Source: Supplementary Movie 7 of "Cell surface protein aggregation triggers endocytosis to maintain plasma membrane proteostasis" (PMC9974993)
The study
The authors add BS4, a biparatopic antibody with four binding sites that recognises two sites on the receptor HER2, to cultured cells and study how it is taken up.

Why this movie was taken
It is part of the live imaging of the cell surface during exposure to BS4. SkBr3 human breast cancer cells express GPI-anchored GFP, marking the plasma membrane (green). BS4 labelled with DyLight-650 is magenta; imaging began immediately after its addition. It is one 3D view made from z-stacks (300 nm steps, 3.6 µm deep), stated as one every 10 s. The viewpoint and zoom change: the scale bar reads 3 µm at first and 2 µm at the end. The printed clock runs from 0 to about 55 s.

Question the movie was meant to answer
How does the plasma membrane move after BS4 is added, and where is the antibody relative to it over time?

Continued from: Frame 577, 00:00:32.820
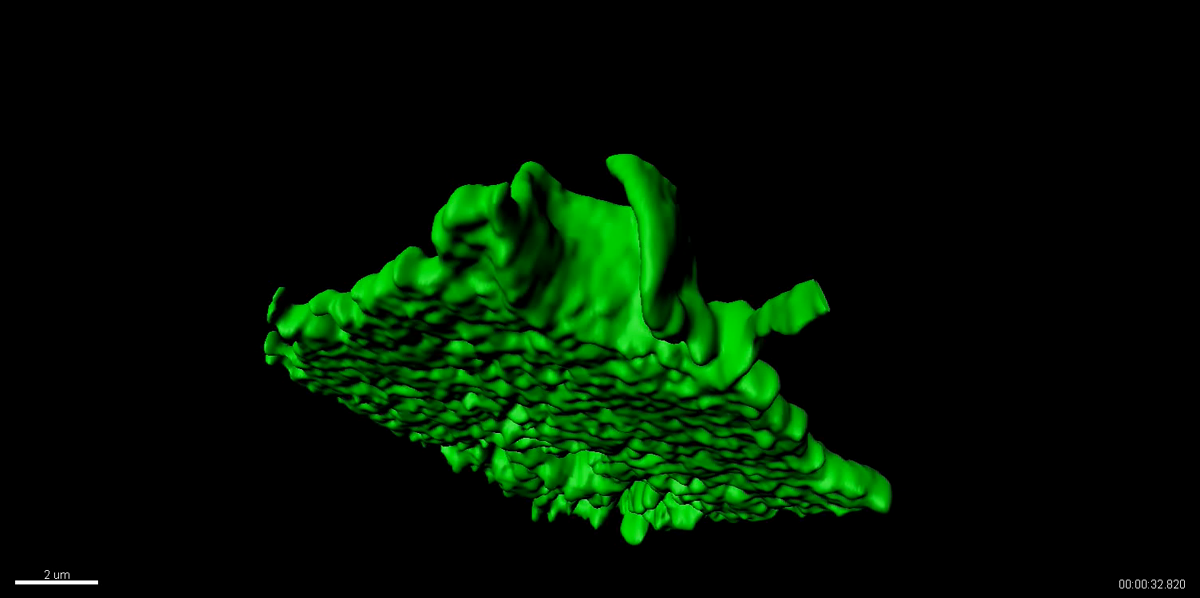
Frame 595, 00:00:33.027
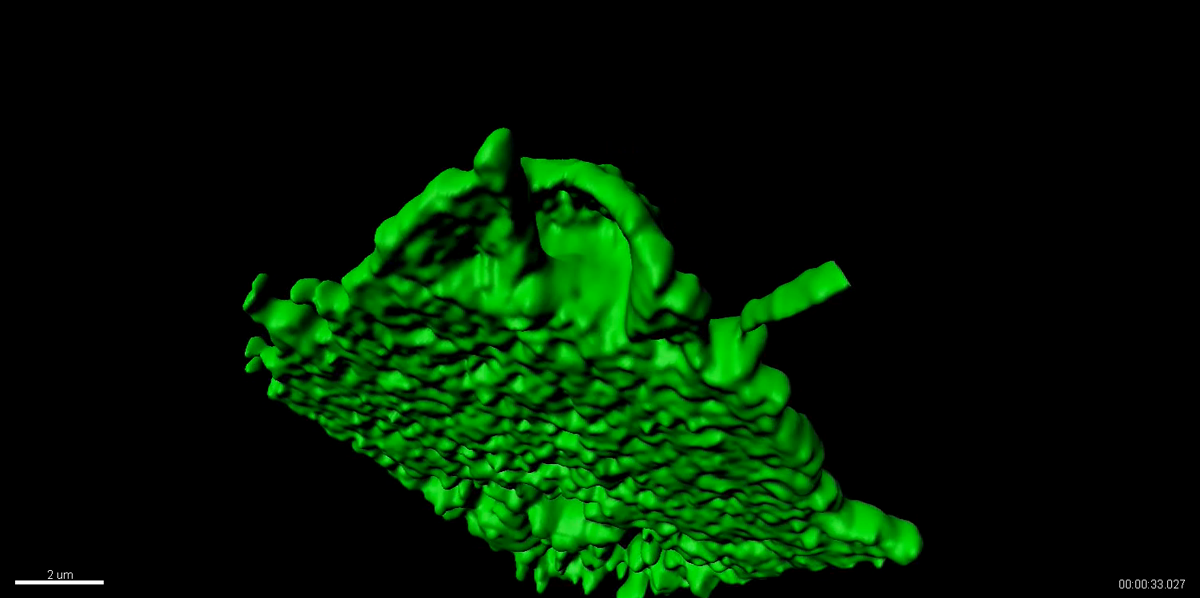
The ruffle has changed from an upright wall into a curved, partly hooded fold, the sort of inward bending that narrows a half-cup. GPI-GFP keeps one shape until 32.995, then changes in a single step by 33.027, while the view hardly moves. The slanting flap gives way to an arched rim overhanging a smooth hollow. On the other side, the lumpy end becomes a broad concave wall topped by a short, finger-like tip, with a dark cleft between the halves.

Actin assembling along the rim probably drives it around, perhaps with actomyosin contraction drawing it inward. In other cells, such curling can lead to macropinosome closure, but this hollow is still open at its front. The gap beneath the rim could be a real opening or thin membrane below threshold, and one stack cannot show whether the fold will persist.

The spur stays attached. The underside's fine wrinkles are replaced almost wholesale in the same step, which strengthens the suspicion that many are thresholded noise. BS4 is not displayed, so whether antibody lines the hollow is unknown.

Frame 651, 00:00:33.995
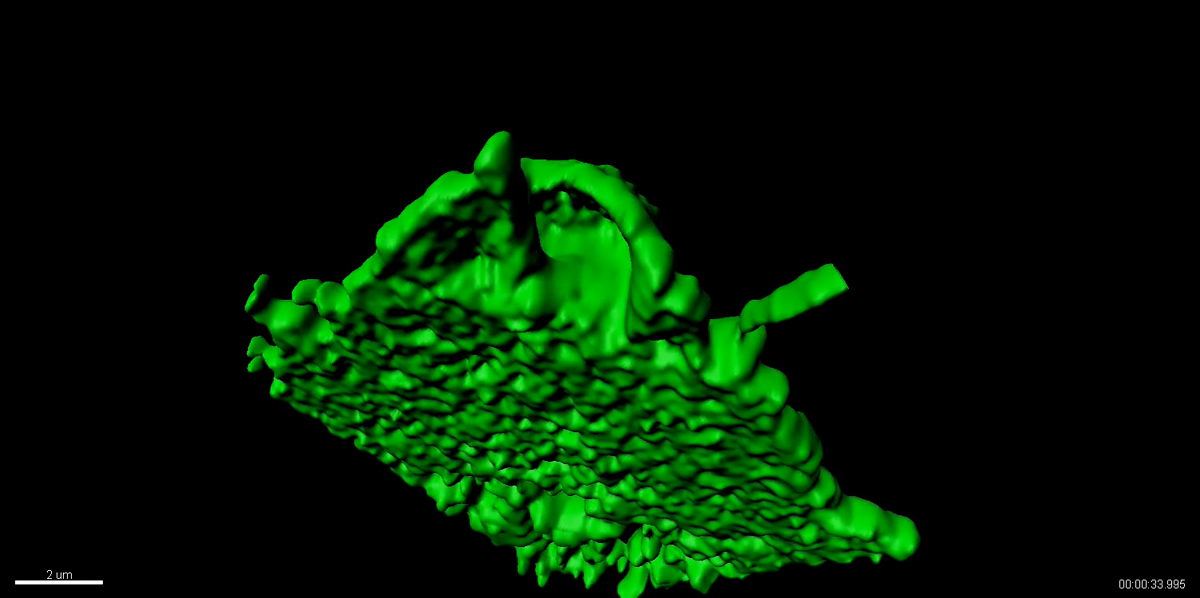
The plasma membrane does not visibly change over this interval. The GPI-GFP surface keeps the hooded rim, the smooth open hollow, the cleft beside the short finger-like tip and the spur in the same arrangement, and only the zoom and viewpoint drift slightly. Even the underside's fine wrinkles persist one for one, as expected if a single stack is held for about one clock second. The stillness therefore does not show that the curled fold has stabilised, and actin may have kept moving the rim between stacks.

Because the wrinkles stay fixed within this hold but were replaced wholesale at the last step, they are not a shimmer caused by the changing view. They could still be noise fixed within one stack, or fine relief that changes between stacks. The half-cup remains open, with no sealed macropinosome visible. BS4 is not displayed, so whether antibody lines the hollow remains unknown.

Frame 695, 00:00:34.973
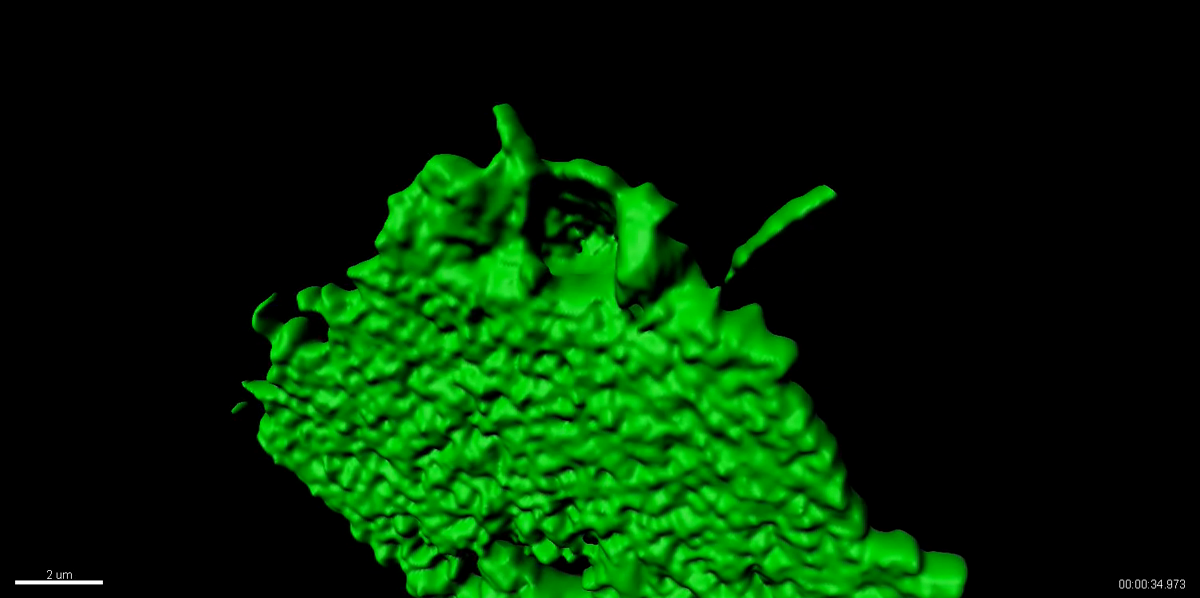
The curled ruffle outlasts the last stack but changes shape, as its two halves draw together around the hollow. In one step between 33.995 and about 34.13, the GPI-GFP surface loses much of the cleft: the rim now meets the base of the finger-like tip, which is longer, and the neighbouring concave wall becomes bulkier and lumpier. The smooth arch on the other side breaks into a thicker flap with pointed edges. Actin assembling along the rim probably pushes the two sides toward each other, though signal crossing threshold could also fill the cleft.

After that step only the view swings further beneath the cell. It shows that the hollow's inner face ends in a jagged edge below the rim, with a dark gap behind. The pocket is still open at the front, and either incomplete or very thin at the back, so no sealed macropinosome is visible.

The spur narrows at its base to a thread, probably a neck near threshold rather than true severing. BS4 is not displayed, so whether antibody lines the hollow remains unknown.

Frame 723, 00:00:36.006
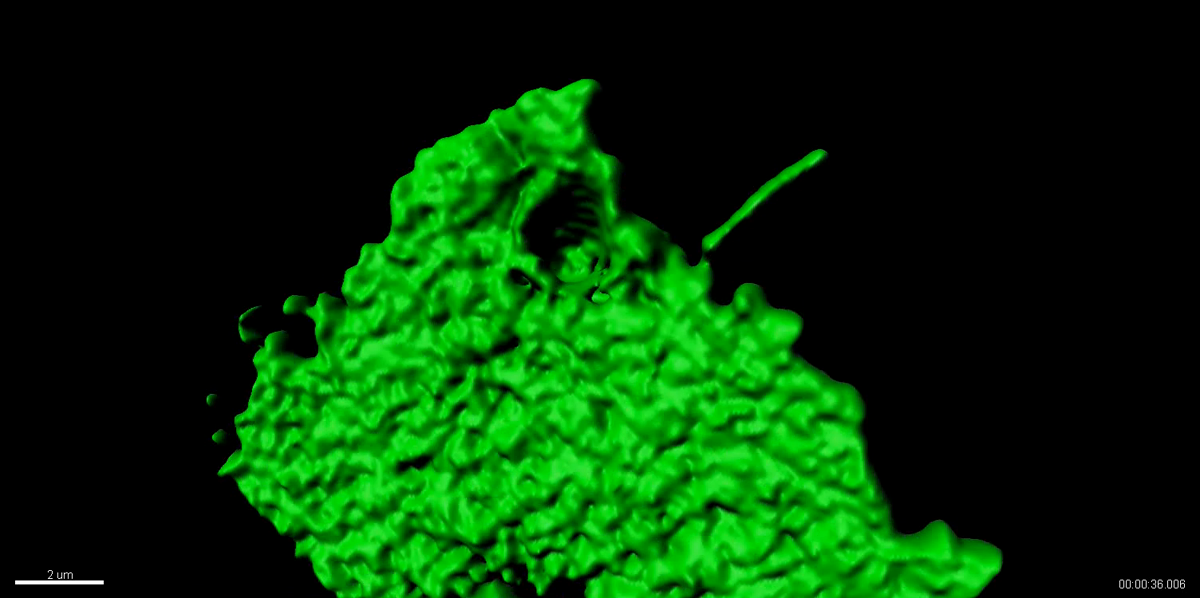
The curled ruffle is closing into a ring around its hollow, although sealing is not visible. GPI-GFP changes in two steps, 10 s apart. At stack 35 the rim is thinner and nearly parted at the top, the finger-like tip has shrunk to a stub beside a small cap, and lumpy membrane lies deep in the hollow. At stack 36 the two halves meet in a broad, pointed sheet, and membrane encircles an opening about 2 µm wide.

Branched actin probably drives the rim together, perhaps with membrane fusing where the edges touch, though overlapping folds or signal crossing threshold would look similar. Other cells use such circular cups to form macropinosomes, often where neighbouring ruffles collide (PMC8355319). The opening seen here is on the underside, because the view is from beneath the cell; it may be a real gap or basal membrane too thin to pass threshold, and it does not tell whether the cup's dorsal mouth is open. Evenly spaced ridges inside, close to the 300 nm slice interval, are probably sampling steps.

The spur rejoins the margin before its neck thins again, supporting a threshold effect rather than severing. BS4 is not displayed, so its presence in the cup remains unknown.

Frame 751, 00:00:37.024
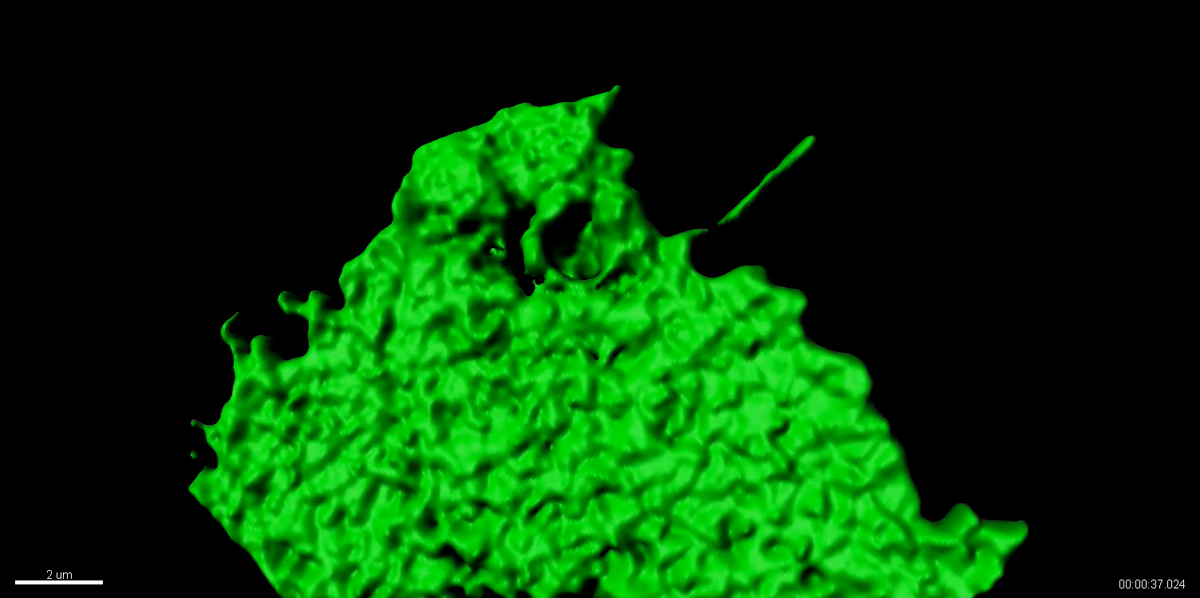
The ring-shaped ruffle is tightening around its hollow, and no sealed vesicle is visible yet. GPI-GFP changes in a single step as the clock reaches 37, one 10 s stack after the last. The main opening, seen from beneath the cell, narrows from about 2 µm to roughly 1.3 µm wide, and a broad, wrinkled sheet replaces the pointed one above it. Branched actin is probably still pushing the rim inward while the lamella spreads beyond it, as in other cells' circular ruffles, although the slight turn of the view contributes to the apparent narrowing.

Beside the opening, a second dark gap now appears, separated from it by a thin strap. The two edges may have met only partly, or thin membrane may have dropped below threshold. Because both gaps are on the underside, neither closure nor openness of the cup's dorsal mouth can be claimed. The sheet's outer edge could be its own margin or membrane cut off at the stack's ceiling.

The spur thins and a tiny break shows at its base, though the margin tapers toward it, so severing remains unlikely. BS4 is not displayed, so whether the narrowing cup holds antibody is unknown.

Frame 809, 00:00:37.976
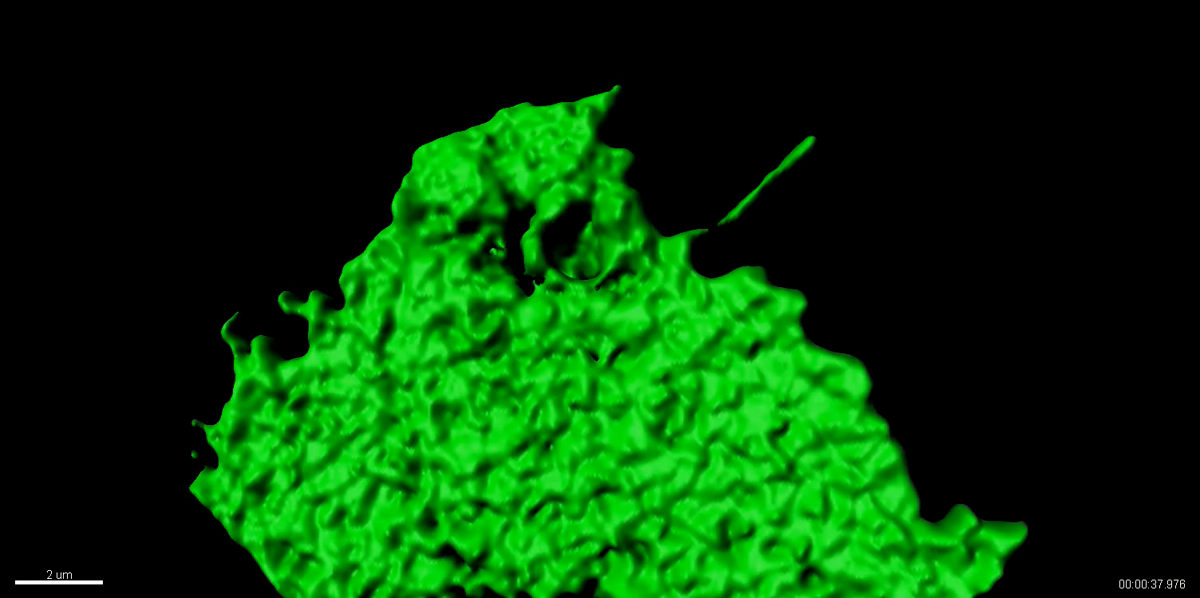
The plasma membrane shows no movement over this interval. The GPI-GFP surface keeps the narrowed cup opening, the thin strap with the second gap beside it, the broad sheet above, and the spur with its tiny basal break, all in the same arrangement, with only a slight wobble of the view. One stack is being held for one clock second, so this does not mean that the ruffle has stalled or that its actin has stopped pushing; the rim could have moved between stacks.

The two gaps and the strap are therefore stable features of this one surface rather than display flicker, but the hold cannot tell real openings from membrane too thin to pass threshold. The gaps lie on the underside, so this view leaves the cup's dorsal mouth unseen: no sealed macropinosome is visible, and none can be excluded. BS4 is not displayed.

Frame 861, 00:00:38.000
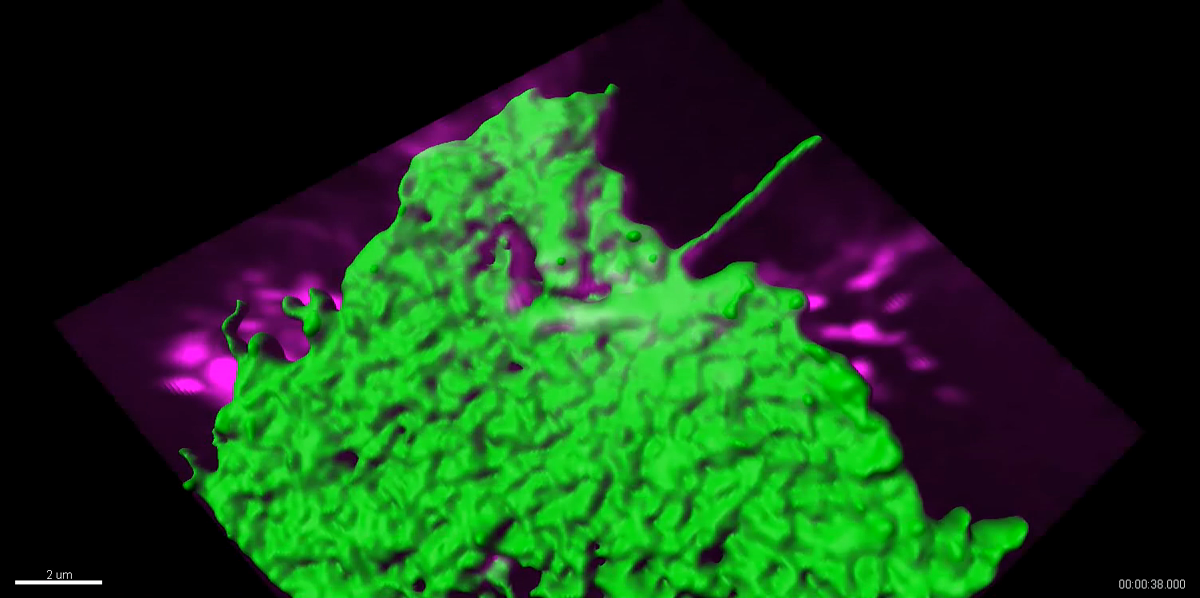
The ruffle has folded further over its hollow, and BS4 overlaps the folded region. In a single GPI-GFP step by 38.000, the roughly 1.3 µm opening is replaced by a narrow vertical pleat with small slits, above a thick, smooth ridge along the cup's base. Closure has therefore probably continued, with actin drawing the edges together, but a neighbouring gap remains on the underside, so a sealed macropinosome is not shown. The spur rejoins the margin, again arguing against severing.

With the surface then held still, the returning BS4 signal shows in the remaining gap and slits and blends most strongly along the basal ridge. Antibody bound to HER2 is thus probably present on the membrane of the closing fold, although signal from membrane behind could contribute. Several small rounded bodies near the ridge appear only with the overlay, so they cannot be called newly formed vesicles. The brightest BS4 patches visible here lie beyond the GPI-GFP margin, probably on neighbouring cells without GFP, and nothing here shows that antibody triggered the folding.

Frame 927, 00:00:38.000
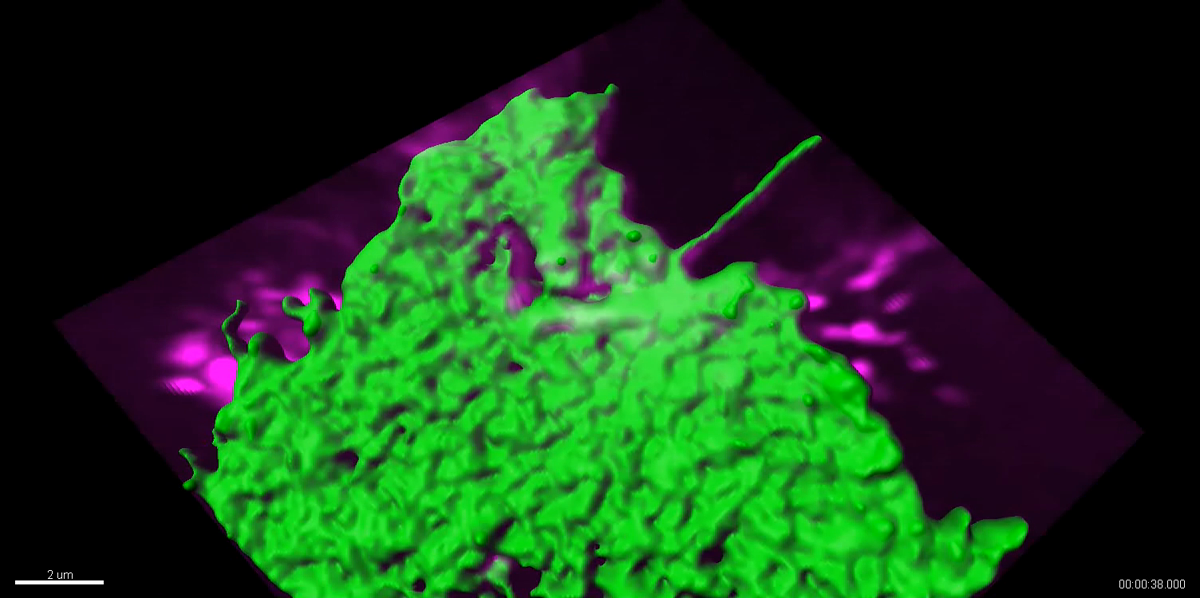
Neither the plasma membrane nor BS4 moves here: the clock stays at 38.000, and the pleat, remaining gap, basal ridge, spur and every antibody patch keep their arrangement while the view drifts slightly. One stack is being held, so this does not show that the ruffle has stalled or that cross-linked HER2 is immobile.

The held view does show BS4 as a dim fringe along one side of the spur and its base, and weakly along the nearby margin. HER2-bound antibody probably coats this thin protrusion too, with the one-sided offset coming from blur, a shift between channels, or membrane too thin to pass the GPI-GFP threshold. The brightest patches remain outside the surface, so their cell of origin is unresolved.

This one time point shows BS4 overlapping the fold, but not its movement inward or its uptake.

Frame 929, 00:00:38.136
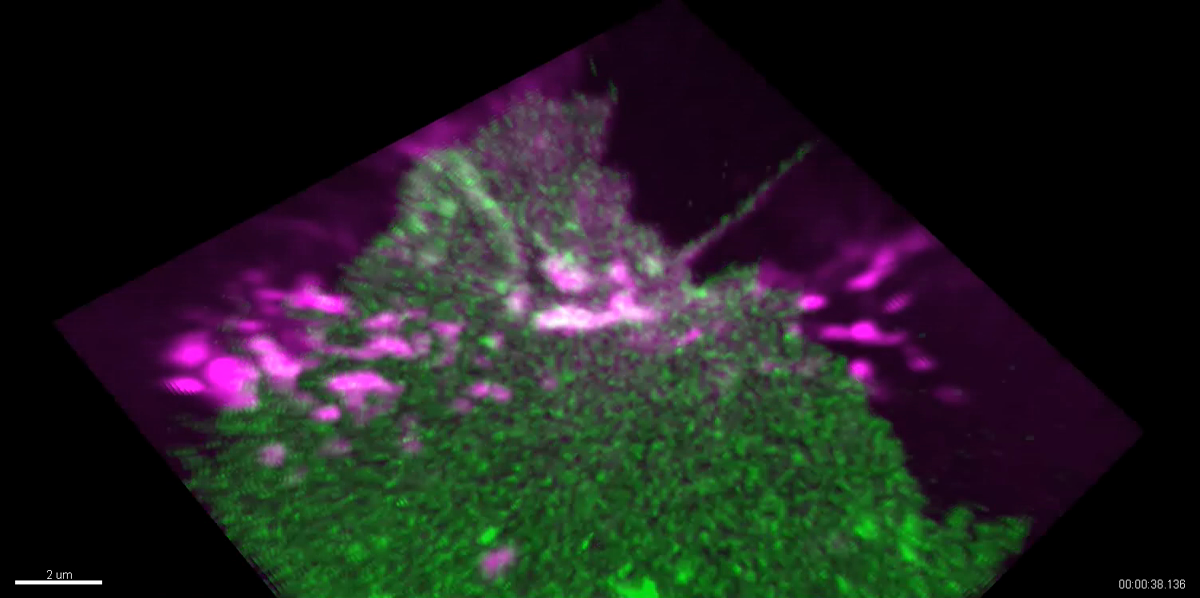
The folded ruffle holds BS4 in dense, membrane-rich patches. With the opaque surface removed and the outline otherwise unchanged, a bright bar of antibody about 2.5 µm long lies along the basal ridge, with several rounded patches just above it in the pleat. GPI-GFP is also bright there, so stacked membrane probably accounts for some of the signal, with receptor clustering possibly adding more. This folded membrane is now as bright as many of the patches elsewhere.

The crowded patches at the cell's flank extend over the lamella, where the surface had hidden them from below, but lack matching GPI-GFP enrichment. They may be HER2 clusters, or membrane of an overlapping neighbour without visible GFP. Most of the lamella has little BS4, and its grainy GPI-GFP supports the suspicion that many wrinkles were thresholded noise.

This is the same stack as before, only drawn differently, so antibody has not suddenly gathered. The compact patches could lie in open folds or closed pockets; uptake is not shown.

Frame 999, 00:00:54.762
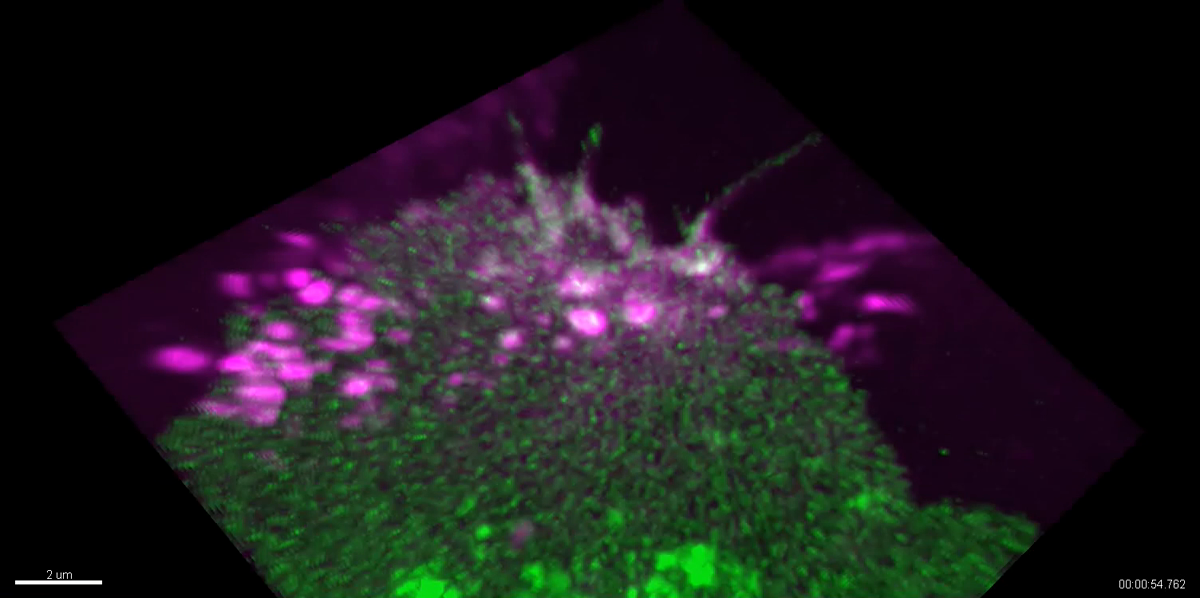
The ruffle is breaking down while BS4-rich membrane near its base gathers into discrete rounded bodies, the best sign yet of macropinosome formation. The basal bar splits into short blocks by stack 41. These become one main patch by stack 47, and rounded bodies up to about 0.9 µm long from about stack 50. They keep some GPI-GFP and stay behind the margin as the sheet goes, which favours pinched-off or nearly closed pockets of antibody-coated surface over a simple open fold. A connection to the surface, or a cross-linked HER2 patch on it, remains possible, since no clear lumen or scission is resolved.

Meanwhile two slender folds stand out of the sheet around stacks 40 to 42, the margin then spreads around the spur by stack 47, folds, and withdraws to thin spikes by the end, probably as branched actin disassembles. The flank's BS4 patches also become more separate, still with little GPI-GFP. Bright interior GPI-GFP bodies carry little BS4, so they are unlikely to be antibody-filled pockets. At 10 s per stack, all this takes nearly three minutes. Every stack here follows BS4 addition, so the sequence alone cannot show that antibody causes it.

